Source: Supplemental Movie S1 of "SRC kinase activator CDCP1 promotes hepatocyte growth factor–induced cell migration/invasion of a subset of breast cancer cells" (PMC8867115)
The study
The authors ask whether CDCP1, a transmembrane protein that binds and activates SRC kinase, affects how human breast cancer cells respond to hepatocyte growth factor (HGF). T47D cells, which have no detectable MET (the HGF receptor) or CDCP1 of their own, were given doxycycline-inducible MET, with or without added CDCP1.

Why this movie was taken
It shows T47D cells expressing MET without added CDCP1, for comparison with movies of cells that also express CDCP1. Lifeact-GFP (green) labels filamentous actin. Single panel, time-lapse on an inverted microscope. HGF was used at 100 ng/ml on serum-starved cells. The printed clock runs from -00:15:00 to 06:00:00, with zero presumably HGF addition; read as h:min:s, the frame count fits about one frame per minute. The legend instead says 1 h after HGF, so the time scale is unsure. How Movie 1 differs from Movie 2 is not stated. No scale bar.

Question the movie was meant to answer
What do the actin cytoskeleton and cell edges do before and after HGF in cells with MET but no added CDCP1?

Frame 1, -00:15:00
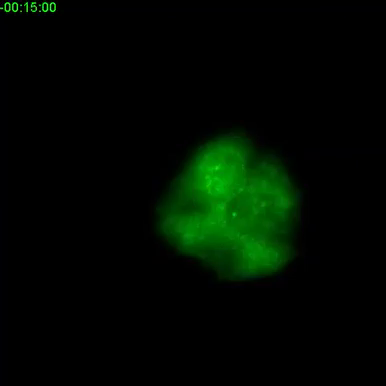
The system is a small island of T47D cells, luminal breast cancer cells that keep epithelial habits and grow as cohesive colonies held together by cadherin junctions. Their shape depends on actin: a contractile cortex and junctional filaments hold the island compact, while branched Arp2/3 networks can push out lamellipodia when Rac is activated. HGF can flip that balance. In other epithelia, it dimerises MET, whose kinase signals through GAB1, PI3K, ERK and Rac to drive ruffling, spreading and sometimes scattering. These cells carry induced MET but no added CDCP1, so the movie tests what the receptor can do without CDCP1's boost to SRC.

Fifteen minutes before presumed HGF addition, the serum-starved island looks quiescent. Several cells press together in a rounded mound with a mostly smooth margin and no clear lamellipodium or filopodia. Lifeact shows few stress fibres; instead, short bright filaments and puncta cluster over one cell, probably microvilli or small ruffles on its upper surface, and fine puncta line some apparent cell boundaries, perhaps junctional actin. Much of the diffuse signal is probably unbound probe and out-of-focus light from a thick colony, so a thin, dim edge could be missed. Cell-to-cell brightness differences may reflect Lifeact expression or thickness rather than filament content.

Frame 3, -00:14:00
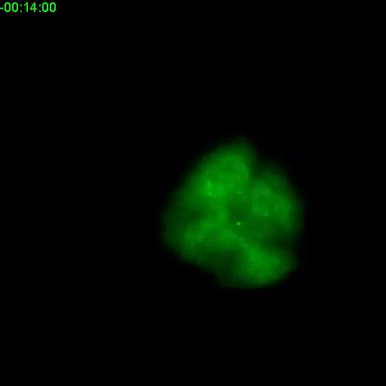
The island stays compact and quiescent over this minute: the same cells keep the same contacts, and none pushes out a lamellipodium or pulls away from a neighbour. This is expected of serum-starved cells whose MET has presumably not yet met HGF.

Most of the short filaments and puncta over the brightest cell have faded, leaving a small cluster, and the fine puncta along cell boundaries have softened too. Microvilli and small ruffles can turn over within a minute or so, but fading across several cells at once, while the whole island shifts together, points to a change of focal plane and stage position rather than coordinated actin disassembly or migration. A rounded outline now clearer in one cell probably also reflects the new plane. One compact actin-rich spot near the island's centre persists, so at least that structure outlasts the interval; its identity is unclear. Lost surface detail therefore cannot yet be read as a baseline trend.

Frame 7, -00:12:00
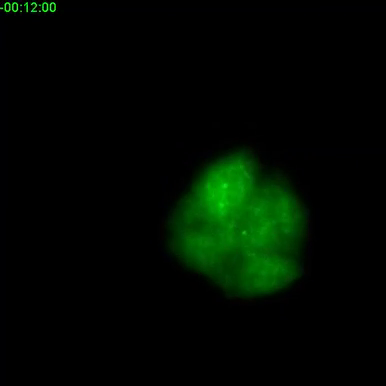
The island stays cohesive and unstimulated: no cell extends a lamellipodium or loses contact with a neighbour, and the cells keep their arrangement as the whole group shifts together, which fits stage drift better than collective migration.

The main change is in the brightest cell, where compact Lifeact-rich spots reappear. One is visible by -00:13:00 and stays in place relative to the cell a minute later, when a second is brighter and a short filament shows along the cell's edge. These may be small actin clusters on the cortex or clumped microvilli, renewed by basal filament turnover that needs no HGF. However, the rounded outline in the neighbouring cell and the detail in the lowest cell fade over the same interval, so a further focus change could explain much of this. That reversal supports the earlier reading that the lost detail was not lasting actin disassembly. The central spot also persists, now for at least three minutes.

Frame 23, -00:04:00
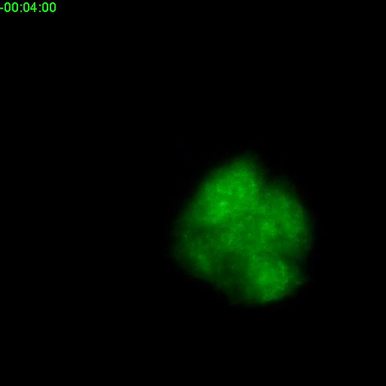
The island remains cohesive and unstimulated to within four minutes of presumed HGF addition: the cells keep their neighbours and no lamellipodium appears at the margin, so cortical and junctional tension still seems to outweigh protrusion. Any ligand-independent signalling from the induced MET is not enough to spread these cells visibly.

Between -00:11:00 and -00:09:00, the brightest cell's compact Lifeact spots give way to a mottled, finely punctate texture, while the lowest cell and the right-hand cells gain fine puncta. Such a near-simultaneous switch across cells suggests a new focal plane, probably showing another level of the cortex with its microvilli or small actin patches. The mottling then rearranges from minute to minute, with one patch in the brightest cell brightening at -00:05:00 and dimming again, which fits basal actin turnover but may be focus flicker.

The central spot fades progressively and is barely visible by -00:04:00. It may be disassembling or drifting out of focus, so its earlier persistence need not mean a stable structure.

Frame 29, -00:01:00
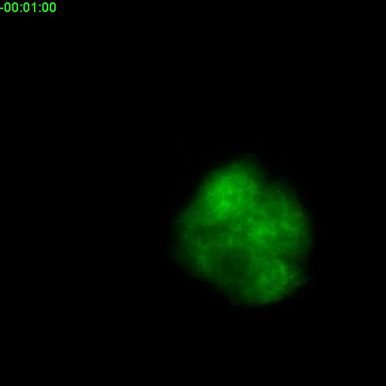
The island reaches the last minute before presumed HGF addition still compact and cohesive. The cells keep their neighbours, and no sustained lamellipodium advances from the margin, so these 14 minutes give a baseline without visible spreading or scattering. Protrusion that begins after zero and lasts would therefore stand out from resting behaviour.

Within the cells, Lifeact signal keeps redistributing. A patch in the right-hand cells brightens by -00:03:00 and stays through -00:01:00, while a patch in the brightest cell dims and then returns near the same place. Local filament assembly and disassembly in the cortex could do this without HGF, but so could small changes in cell height or focus. A row of puncta along one side of the lowest cell lasts the whole interval, probably cortical or junctional actin, or microvilli at the cell's rim. The brightest cell's outer border looks slightly drawn in and softer, a shift too small to call retraction.

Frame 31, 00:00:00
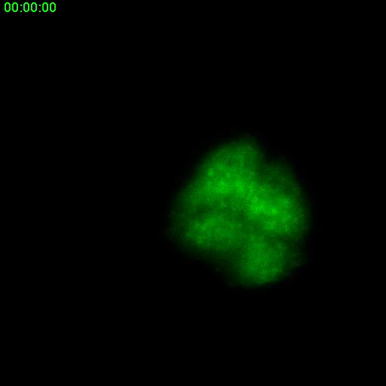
The island reaches presumed HGF addition still cohesive, with no lamellipodium at its margin and no cell separating from a neighbour. In other epithelia, MET is phosphorylated within about a minute of HGF binding, but Rac-driven ruffling usually takes several minutes, so this frame is best read as the starting state rather than a response.

Lifeact's distribution nevertheless changes abruptly in every cell. Dim grooves now set off the lower cells more clearly, broad patches brighten in the right-hand and lower-left cells, and compact spots reappear in the upper cell, which no longer dominates in brightness. The row of puncta along the lowest cell is lost. Because the whole island also jumps without rearranging, a stage and focus disturbance, perhaps from adding HGF, explains this better than simultaneous actin remodelling. A fast contraction that deepens the cell boundaries cannot be excluded. Later frames should therefore be compared with this new view as well as the earlier baseline.

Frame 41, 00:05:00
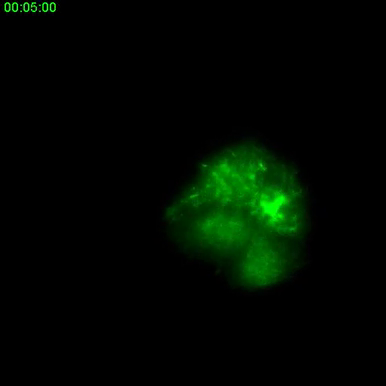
The first change that stands out from baseline is a strong local build-up of F-actin in the right-hand cell, probably the start of an HGF response. Its Lifeact patch sharpens by 3 min, then brightens and enlarges into an irregular, branched mass by 5 min, well beyond the earlier flicker. In other epithelia, MET drives Rac and Arp2/3 to raise dorsal ruffles within minutes, and this patch, inside the cell's outline, could be one. A contractile actin cluster or part of the cell folding or rounding up would look similar.

The upper cell also gains short filaments and clumps between 1 and 5 min, and fine filaments line the island's left shoulder. These could be small ruffles or microvilli, but the lower cells stay smooth, so a tilted or shifted focal plane may contribute. The notch between the upper and right-hand cells fills in by 3 min, perhaps slight spreading. The island remains cohesive, with no broad lamellipodium, so any early response is actin reorganisation without scattering.

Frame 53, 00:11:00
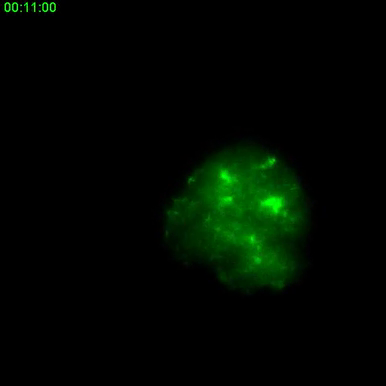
The island is now mounting an actin response that spreads from cell to cell, which strengthens the case for an HGF effect. In the right-hand cell, the branched F-actin mass briefly encloses a dark gap at 6 min, fills in by 7 min, then shrinks to a smaller patch by 11 min. The upper cell's loose filament network meanwhile condenses into two compact foci by 8 min, which outlast the baseline flicker. Circular dorsal ruffles close this way in other growth-factor-treated cells, often internalising membrane and fluid, but myosin-driven gathering of cortical actin could look similar.

Edges become active too: small curled, ruffle-like structures change shape each minute at the upper right and left margins, probably from Rac-driven Arp2/3 assembly. The lower cells lag, gaining puncta at about 10–11 min, though focus may contribute. The upper left shoulder fills out, suggesting slight spreading, yet the cells remain together. MET without added CDCP1 therefore appears able to start ruffling.

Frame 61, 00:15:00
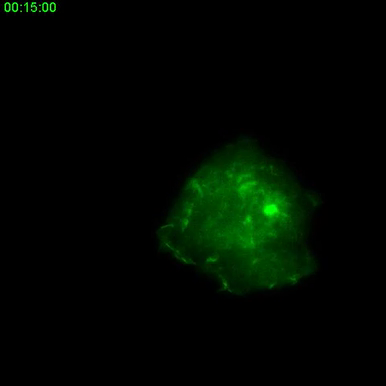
The island is now moving from ruffling mostly over its surface to active protrusion at its edges. A thin F-actin line appears along the lower-left margin by 13 min. By 15 min it is a longer, broken band with a curved piece at the corner, and the dim cytoplasm there reaches farther out. Shorter bright ruffles line the lowest cell, and faint sheets or flaps extend from the lower right, right and top, so the smooth outline becomes angular. Rac-driven Arp2/3 assembly probably builds these early lamellipodia and folds their rims upward. The lower cells, which lagged earlier, have joined in.

The right-hand F-actin mass contracts into a compact focus, while the upper cell's two foci weaken and curved bands lie nearby by 15 min. This fits dorsal ruffles closing and re-forming, though a focus change may contribute. The notch beside the lowest cell becomes shallower without any cell detaching, so MET without added CDCP1 appears to support early spreading, with no sign of scattering.

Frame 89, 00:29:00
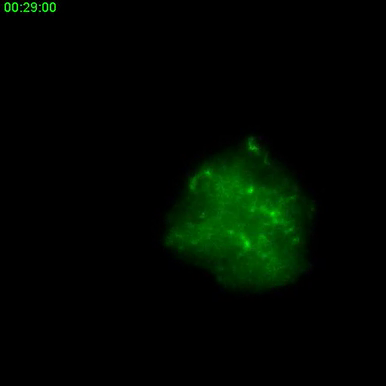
The island's ruffling response peaks and then becomes patchy, and about half of the ground it gained is given back. Its footprint, some 10% larger than at zero by 15-17 min, is only about 4% larger by 29 min, so the early spreading was real but is not being held. Between 17 and 22 min, F-actin ruffles line much of the left and lower-left margin, and a flap on the right brightens and thickens as it folds. By 29 min these have largely faded, the lower edge is smooth again and the side corners have drawn in. Activity persists as a curved ruffle on the upper left shoulder from 25 min and a new one at the top tip from about 27 min.

Inside the outline, the right-hand focus loosens into small clusters, while a central ring-like patch condenses, enlarges to 22 min and then shrinks, consistent with repeated dorsal ruffling.

Rac–Arp2/3 activity probably now fires locally, perhaps as MET is internalised or adhesions fail to anchor the new edges. Softer focus may hide thin lamellipodia. No cell has separated.

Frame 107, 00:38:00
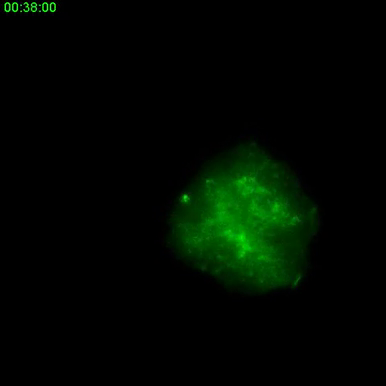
The island keeps ruffling in short local bursts, while one stretch of its margin gains a little ground as the rest holds still. At the notch between the lower-left and lowest cells, small F-actin ruffles appear at 31-32 min as dim cytoplasm fills the recess, and the notch loses more than half its depth and stays nearly straight to 38 min. The island's total footprint is the same at 38 as at 29 min, so this is local reshaping and not renewed spreading. Adhesion may have stabilised this edge, although contractile rounding of the island could also flatten a notch.

Elsewhere, ruffles turn over within minutes. The left-shoulder ruffle shrinks to a spot and disappears by 32 min, while the top-tip ruffle compacts and is lost by 38 min. New ones arise on the left margin at 35 min and at the lower right by 38 min, suggesting that Rac-Arp2/3 activity keeps relocating.

Inside the outline, the central F-actin patch extends into a branched band, then broadens, and the upper focus opens into a wider patch. Dorsal ruffles or contractile cortical networks could do this, though focus may soften them. No cell separates.

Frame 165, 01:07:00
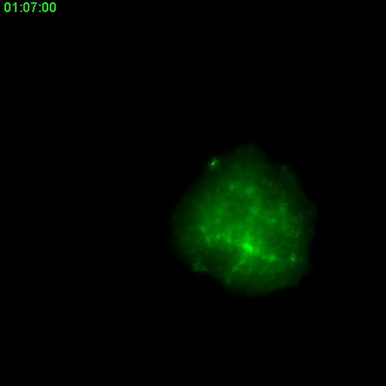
The island is shifting from scattered surface ruffling toward a more ordered actin network between its cells. By 46-49 min the central F-actin patch is a long band, with a short arm running toward the lower margin, and by 58-62 min it has sharpened into a bright hub whose arms follow what look like cell boundaries. The upper arm forms separately: an F-actin cluster that brightens above the hub at 54-58 min stretches into a line toward it by 60-62 min. The hub and lower arms remain at 67 min, though dimmer, while the upper arm has largely faded. Junctional actomyosin gathering where several cells meet would explain this and could help hold the island together, so my dorsal-ruffle reading of this central patch now seems less likely. Ruffles crowded over the boundaries, or a focus change, remain possible.

At the margin, Rac–Arp2/3 activity probably still fires in brief bursts: a ruffle on the left shoulder curls and compacts by 47 min, others appear near the top and on the right flank, and most are gone by 67 min. The outline draws back almost to its size at zero, and the lower-left edge is shallowly indented again, so little of the early spreading is held. More than an hour after presumed HGF addition, no cell has scattered.

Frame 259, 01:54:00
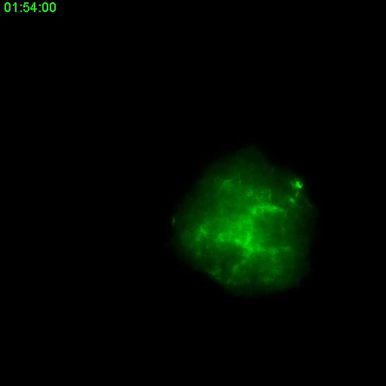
The island now holds two actin systems that behave differently: a lasting network between cells and short-lived bursts above or beside it. The hub and its lower arms recur along the same lines through 114 min, which strengthens the reading of junctional actomyosin where several cells meet. From about 71 min a round F-actin spot sits just above a dimmer hub; it is not simply lost, but merges with the hub, which is thick and bright by 79 min, so actin gathered beside the junction may feed into it. The upper arm is faintly back by 85-89 min, so its earlier loss was not lasting, and by 114 min it meets a curved band that could be a boundary or a ruffle.

In the right-hand cells, a thick F-actin bar at 83 min disperses by 91 min. The island looks quieter at 99 min, but this whole-field dimming is probably optical. Branched ruffle-like structures then appear at 106 min and a compact ruffle at the upper right margin by 112-114 min. MET signalling, or basal activity, probably still triggers local Rac–Arp2/3 assembly. The lower-left indentation flattens again, yet the footprint has settled at about its size at zero and no cell separates, suggesting that junctional cohesion still outweighs protrusion.

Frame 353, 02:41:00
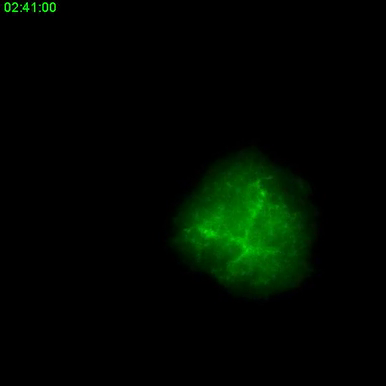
The island is consolidating the actin network between its cells while its margin goes through a very quiet spell. The hub persists throughout, but it now resolves into two points: the left arm meets the upper arm slightly above the place where the right and lower-left arms meet, most clearly from about 150 min. Two three-way junctions joined by one short contact are what four cells packed together normally form, so this supports junctional actin over surface ruffles. By 153 min the upper and left arms are thin, nearly straight lines, as actomyosin tension balanced across cadherin contacts would produce, though a sharper focal plane could also make them look cleaner. The curved band seen at 114 min is not kept: the upper arm is thick and bent at 129 min, then extends straighter and forks near its tip by 153 min, so the band was probably a boundary that shifted or a ruffle lying over one.

Brief F-actin clusters still form, many near the outer ends of these arms: at the left and right at 122 min, the upper right at 145 min and the left again at 161 min. A small point at the left corner at 145 min does not last. Residual Rac–Arp2/3 activity probably drives these bursts, but the island does not expand and no cell separates.

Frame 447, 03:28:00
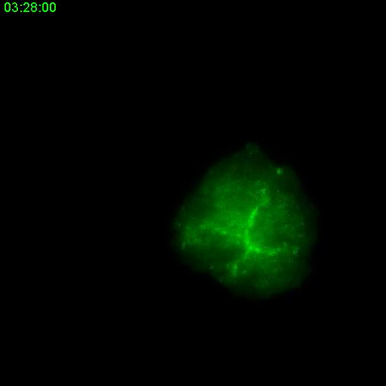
The island keeps reinforcing its internal actin network, but the load now seems unevenly shared. At 169 min the upper arm is broken into separate bright patches. From 177 min its inner part is more continuous, and by 200-208 min it is a thick, bowed band running down the short central contact into the brightened right arm, wrapping the right-hand cell, while the left arm is fainter. The left arm's inner end also creeps away from the right arm, so the short contact between the two three-way junctions grows longer. Actomyosin recruited to the right-hand cell's contacts could do this, with the bow reflecting unequal pressure or tension between neighbours, so my balanced-tension reading of straight arms no longer fits the upper one. Ruffles stacked over the boundary remain possible.

Short-lived F-actin clusters keep forming near the arms' outer ends and the margin: at the upper and left ends at 185 min, a thin bright ruffle along the lower-left edge at about 189-191 min, a curved one on the right flank at 193 min, and spots near the top at 200 min and upper right at 208 min. Rac-Arp2/3 activity probably persists where cells have free surface, but the outline barely changes and no cell separates.

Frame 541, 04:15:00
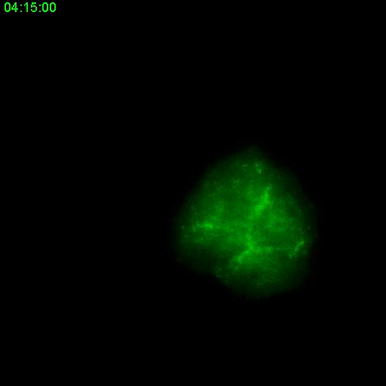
The island's internal actin network is being remodelled contact by contact while its layout persists. The bow around the right-hand cell relaxes and returns: the upper arm and short central contact look kinked and less bowed at 212-218 min, then curve smoothly into a bright right arm again at 223-236 min. The upper arm then extends outward at 239 min and turns beaded, and by 255 min a thick outer segment is separated from the junctions by a dim stretch. The right arm reaches nearly to the margin by 247 min but is thin by 255 min, the left arm brightens at 231 min while its inner end keeps moving away from the right arm, and the lower-left arm brightens by 255 min. Actomyosin probably assembles and disassembles along each junction as neighbours pull and relax, so the load stays uneven but shifts; focus could add to the dim stretch.

Free surfaces still ruffle briefly. F-actin clusters form at the left corner at 223 min and near the top at 231 min, and a sharp crescent on the upper left shoulder at 239 min is lost by 247 min. A small ruffle near the right arm's end is an oblique streak by 255 min. More than four hours after presumed HGF addition, Rac-Arp2/3 activity probably persists, yet the outline does not clearly expand and no cell separates.

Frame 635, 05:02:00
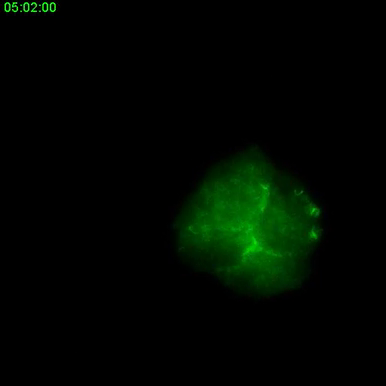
The island's free edges become more active again, while one of its internal contacts lengthens. On the right-hand cell's upper flank, a bright linear ruffle at 264-265 min lifts into a jutting flap by 269 min and draws back soon after. An F-actin-rich tuft juts from the lower-left corner at 269-273 min, is gone by 279 min as a small arc appears at the left corner, and is back at the lower left by 287 min. Activity then returns to the right-hand cell: small ruffles on its upper flank at 287 min, a spiky protrusion at its edge by 294 min, then a curl and two bright clusters by 302 min, with that edge bulging slightly outward. Rac–Arp2/3 activity probably recurs at these exposed corners, but adhesions do not seem to hold the new edge for long.

Inside, the short contact joining the two three-way junctions is stretched to about twice its length at 158 min by 287 min, then shortens somewhat by 302 min as the lower junction thickens. Neighbours seem to be slowly rearranging their shared borders without letting go, perhaps with local actomyosin pulling the lower junction back. No cell separates five hours after presumed HGF addition.

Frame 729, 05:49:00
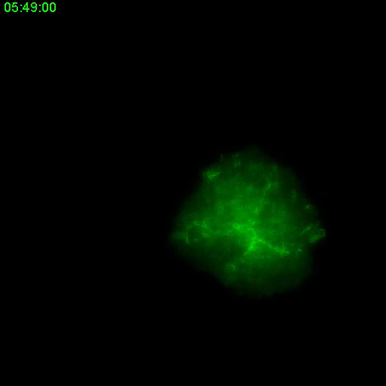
The island's exposed edges sustain their late bout of ruffling, while the contacts between its cells keep trading actin. On the right-hand side, F-actin clusters build near the outer end of the right arm from 310 min and peak as a bright, folded ruffle at about 325 min. They then dim as a thin flap projects from the flank above by 333 min. That flap fades, and another stands out lower down at 349 min. Rac–Arp2/3 probably keeps restarting on this free surface, with weakly anchored sheets folding back. By 349 min, a looped ruffle at the left corner and another on the upper left shoulder show that activity is not confined to one cell.

Inside, the lower-left arm stays thick and straight to 341 min while the lower junction moves up toward the left arm, so the short contact between the two junctions shrinks to about its length at 158 min. Contraction along the lower-left and central contacts could do this, which would make the earlier lengthening reversible and not the start of separation. By 349 min the upper arm fades, the lower-left one shortens and the right one brightens, perhaps as junctional actomyosin is redistributed, though focus may contribute. Nearly six hours after presumed HGF addition, MET without added CDCP1 still shows ruffling without lasting spread or cell separation.

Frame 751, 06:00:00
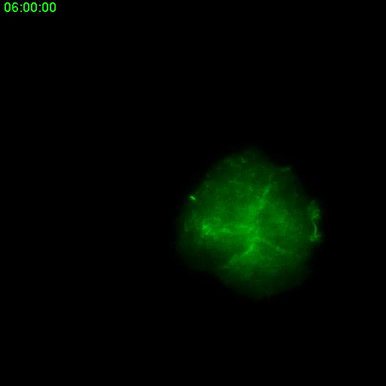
The island ends the movie still ruffling at its free edges and still held together. On the right-hand side, F-actin gathers into a hooked ruffle at the outer end of the right arm by 353 min and is largely gone by 357 min. A small ring then appears on the flank above, compacts by 358 min, and is followed by a long curved ruffle with looped ends at 360 min. The left-corner tuft seen at 351 min draws back, leaving that corner rounder, while a shoulder ruffle condenses to a bright speck. Rac-Arp2/3 probably keeps restarting protrusions that adhesions fail to anchor.

Inside, the upper arm recovers from 353 min and the left arm brightens as the right one thins, so the upper arm's fading was brief and junctional actin is still being exchanged.

MET without added CDCP1 therefore accompanies persistent ruffling but neither sustained spreading nor scattering. The short baseline, lack of an untreated control and uncertain clock limit how much can be credited to HGF.

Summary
This small T47D island balances cohesion, from cortical and junctional actin, against protrusion, which in other epithelia MET drives through Rac and Arp2/3. From -15 min to 0 it stayed compact, with flickering surface puncta and no sustained lamellipodium; its drift, and its jump at 0, came from the stage. F-actin then built up in the right-hand cell by 3-5 min and condensed into foci in the upper cell by 8 min. Small edge ruffles began at about 5-7 min, reached the lower margin by 11-13 min, peaked near 20 min and became patchy by 29 min. The footprint grew about 10% by 15-17 min, then drew back almost to its starting size by about 70 min, probably because adhesions did not anchor the new edges. From about 46 min, and sharply by 62 min, an F-actin network formed along apparent cell contacts and persisted to 360 min. By about 150 min it resolved into two three-way junctions, whose connecting contact roughly doubled in length by 287 min and shortened again by 342 min. Edge ruffling was weakest at about 2-3.5 h, then climbed again after about 4 h to nearly half its early level by the end. No cell separated.

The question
Partly answered. Before presumed HGF addition, the edges are smooth and quiet, with only small actin fluctuations. Afterwards, F-actin patches and marginal ruffles appear (5, 15, 22 and 29 min) with brief spreading, then apparent junctional actin (62, 208 and 360 min), without lasting spread or scattering. The second island without added CDCP1 (Movie 2) repeats the onset at 4-5 min, the ruffling, its decline and its late return, so the early response is not peculiar to these cells. The cause is still unproven: there is no untreated control, the baseline is short, the stage is disturbed at zero, and the legend's time scale conflicts with the clock. Slow whole-island brightness changes match those in Movie 2, so they are mostly optical. In the two CDCP1 movies, bright F-actin covers much of the island by about 3 min, which suggests a faster or larger response, but their baselines and brightness differ and only these examples are available.

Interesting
First, F-actin became more prominent along apparent contacts within about an hour, although HGF loosens junctions in many epithelia. MET here might reinforce cohesion, or flattening and focus might only reveal existing actin. Movie 2 shows no comparable network, so this may depend on the island. Confidence is low to moderate; confocal stacks of E-cadherin and phospho-myosin, with and without HGF, would test it.

Second, ruffling faded and then returned after about 4 h in both islands, although MET is usually internalised and degraded after HGF binding (PMC10622846). Replenishment by induced expression, endosomal signalling or basal activity could sustain it. Recurrence is well supported, its cause is not; adding a MET inhibitor at 4 h, alongside unstimulated controls and a Rac sensor, would separate these.

Third, ruffles often arose at corners and near the outer ends of junctional arms, yet rarely kept the ground they gained. In fibroblasts on square islands, growth factor makes Rac activity and lamellipodia favour corners, through paxillin (PMC3237434). Corners here may favour Rac in the same way while weak adhesion prevents anchoring. Confidence is low to moderate; mapping ruffle positions, imaging paxillin and comparing richer matrix would test this.

